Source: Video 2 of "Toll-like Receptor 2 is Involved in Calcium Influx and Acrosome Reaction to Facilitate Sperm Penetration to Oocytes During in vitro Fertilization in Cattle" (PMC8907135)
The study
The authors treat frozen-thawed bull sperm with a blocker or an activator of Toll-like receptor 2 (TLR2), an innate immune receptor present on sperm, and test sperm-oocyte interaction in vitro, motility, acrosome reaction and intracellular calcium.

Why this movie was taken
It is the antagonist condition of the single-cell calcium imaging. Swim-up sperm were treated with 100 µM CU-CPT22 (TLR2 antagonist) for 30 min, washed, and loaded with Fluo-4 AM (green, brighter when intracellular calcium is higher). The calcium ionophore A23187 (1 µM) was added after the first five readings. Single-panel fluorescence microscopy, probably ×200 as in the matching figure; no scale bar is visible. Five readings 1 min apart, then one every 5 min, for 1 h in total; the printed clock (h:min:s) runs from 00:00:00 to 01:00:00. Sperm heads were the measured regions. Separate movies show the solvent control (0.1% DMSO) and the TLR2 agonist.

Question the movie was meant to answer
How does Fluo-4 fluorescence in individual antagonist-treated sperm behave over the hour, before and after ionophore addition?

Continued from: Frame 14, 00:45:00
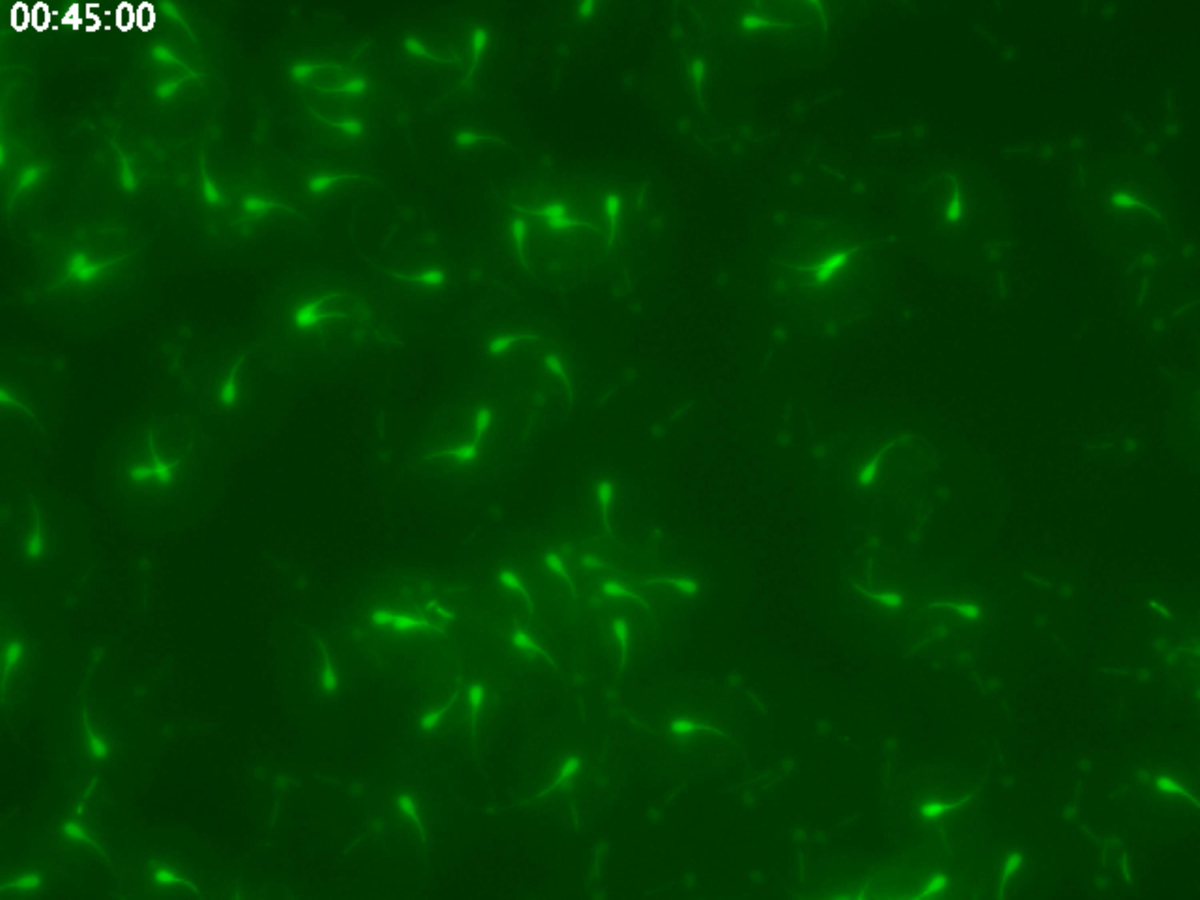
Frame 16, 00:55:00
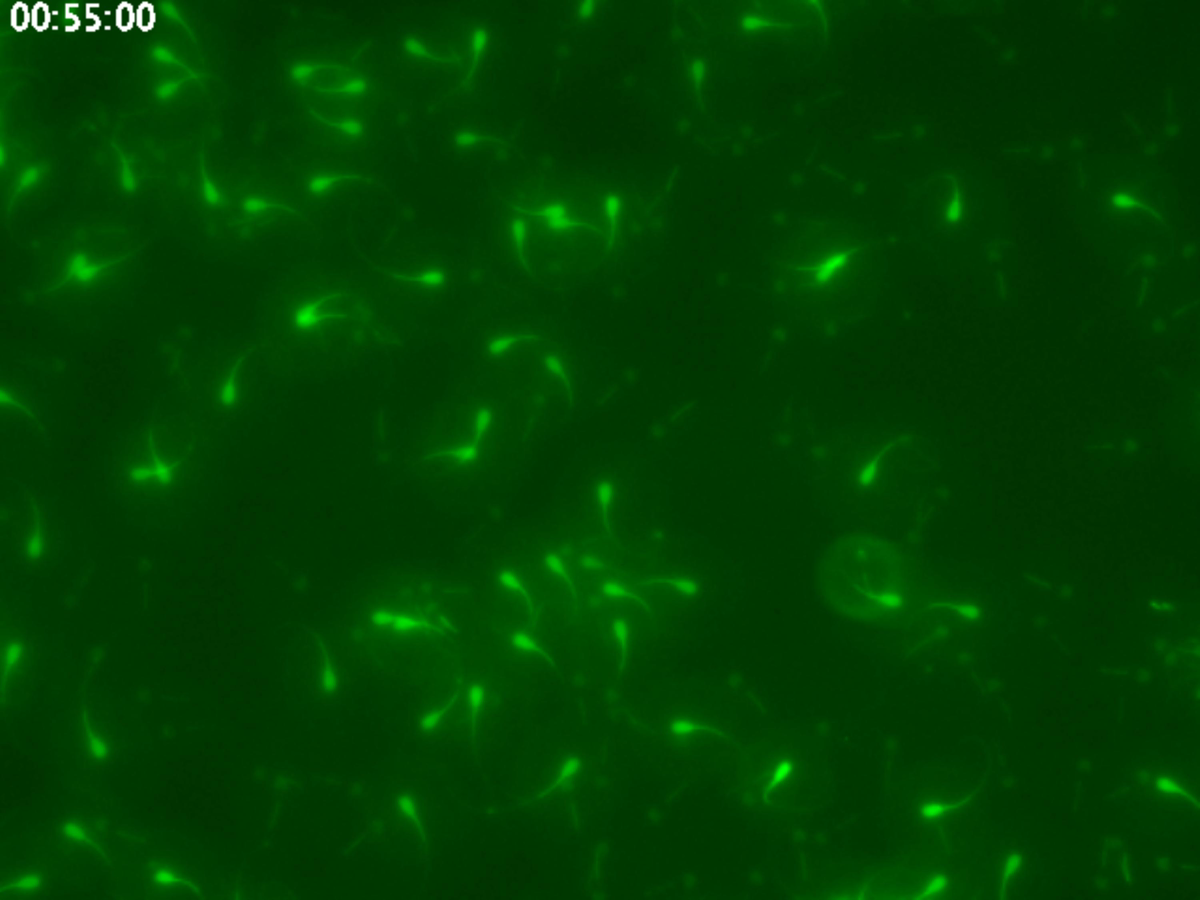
The antagonist-treated sperm now approach a true plateau about 50 minutes after A23187: responding heads gain only some 2% from minute 45 to 55, with no recovery toward baseline. Influx and extrusion are probably close to balance, or the dye has little capacity left. The faint heads and rod-like midpieces also stay faint. After so long with ionophore, dye loss from damaged membranes explains them better than merely low calcium.

The changes again come from individual cells. A bright sperm lies at the lower edge at minute 50 and is gone by 55, when a sperm with a hooked midpiece lies about eleven head lengths away on previously empty ground. Their nearly identical brightness suggests that one loosely held, loaded cell moved, though two cells are possible. It outshines most residents, perhaps through tilt, heavier dye loading or less bleaching, so its brightness is not evidence of a new calcium rise. The thin rod near the right edge changes shape and tilt in place, by weak beating or passive bending.

The disc over one attached sperm at minute 55 is probably a defocused cell or particle above it, since the sperm beneath keeps its shape and signal.

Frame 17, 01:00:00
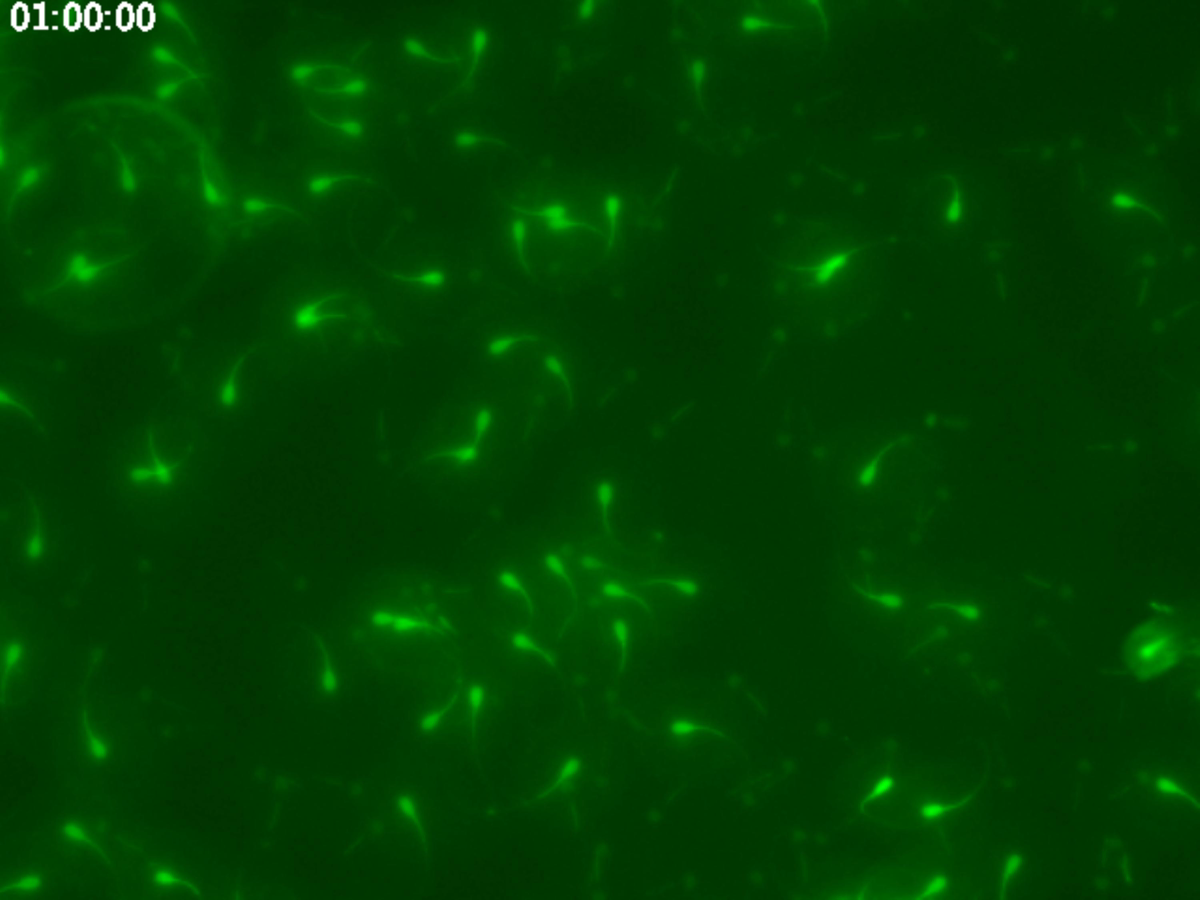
The antagonist-treated sperm end the hour still holding their calcium load: responding heads slip by only about 2% from minute 55 to 60, as do the faint cells, so this is more likely bleaching or focus than the start of recovery. Across the movie, responding cells show a flat baseline, a rapid threefold rise around ionophore addition, a slow further climb of nearly half by about minute 50, then a plateau. TLR2 blockade therefore leaves forced loading possible in these sperm; any effect on its size or on how many respond needs the solvent control.

The hooked sperm near the lower edge shifts about four head lengths toward its neighbour with its bend and orientation almost unchanged. A rigid shape moving partly sideways suggests drift more than progressive swimming. A faint sperm settles beside an attached cell right of centre; as a newcomer, its dimness probably reflects poor dye retention rather than bleaching in this field.

The earlier disc has gone, leaving the sperm beneath unaltered, as expected for something floating above. New rings, one around a sperm-like core, are probably defocused cells too.

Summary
Bull sperm keep resting calcium low by balancing entry and release from stores against extrusion by membrane pumps. From other work, they use calcium rises to change flagellar beating and trigger acrosomal exocytosis. From 0 to 4 min, these antagonist-treated sperm held a nearly steady baseline, fading slightly at first, with most attached heads faint and a stable minority bright. Cells arriving, leaving and pivoting suggested that some could still move. By 5 min, the first reading after A23187 was due, responding heads had brightened about threefold together, consistent with the ionophore admitting calcium faster than the pumps could remove it. They then climbed slowly by nearly half again, levelling off only at about 50 min and not recovering by 60. Influx probably outpaced extrusion for most of the hour before the two balanced or Fluo-4 neared saturation. Roughly half of the sperm, faint heads and rod-like midpieces, never visibly responded, probably through dye loss or damaged membranes. Other changes came from individual cells arriving, shifting or fading.

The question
In the sperm that respond, Fluo-4 stays low from 0 to 4 min, jumps by 5 min, creeps upward to about 50 min, then holds. Compare 4 with 5 min for the jump, then 5, 25 and 55 min for the climb. Already bright cells change less at first, and about half of the cells stay faint. The movie answers only partly how much calcium rose, because Fluo-4 is not ratiometric and may saturate. The study's three companion movies, whose treatments their frames do not show, reach a similar level at 5 min but then climb 1.7- to 2-fold, against about 1.5-fold here, and only about a fifth or fewer of their baseline heads fail to respond. So this field responds more weakly and in fewer cells. Whether TLR2 blockade caused that, rather than membrane damage, dye loading or the choice of field, needs replicate head traces matched to the solvent control.

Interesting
Responders and faint non-responders coexist through the hour, and one bright sperm lost its head signal between 5 and 10 min, leaving a rod. The faint cells may have leaky membranes and little dye. The split is clear; its cause is moderately likely. It also matters for the question, since 100 µM antagonist might itself harm some sperm. A viability stain and a calcium-insensitive co-loaded dye, in treated and control cells, would separate dye loss from failed calcium entry.

Most loaded sperm keep almost the same curved midpiece from 25 to 60 min. Sustained calcium may arrest the axoneme in a bend; in boar sperm, a related ionophore abolishes motility (PMC13627754). I am sure of the repeated shapes but unsure of arrest, since attached heads also held still before ionophore and sampling is sparse. High-speed imaging before and after A23187, with calcium chelation, would test this.

Some sperm, such as the isolated bright cell at the upper right, are bright before ionophore, gain only about a fifth at 5 min, then climb like the others to about 1.6 times baseline. They may already carry raised calcium, through cryodamage or capacitation-like change, or simply more dye. My confidence is low, but the later climb argues that their dye was not saturated at the start. Ratiometric imaging with acrosome and viability stains, in fresh and frozen-thawed sperm, would distinguish these.

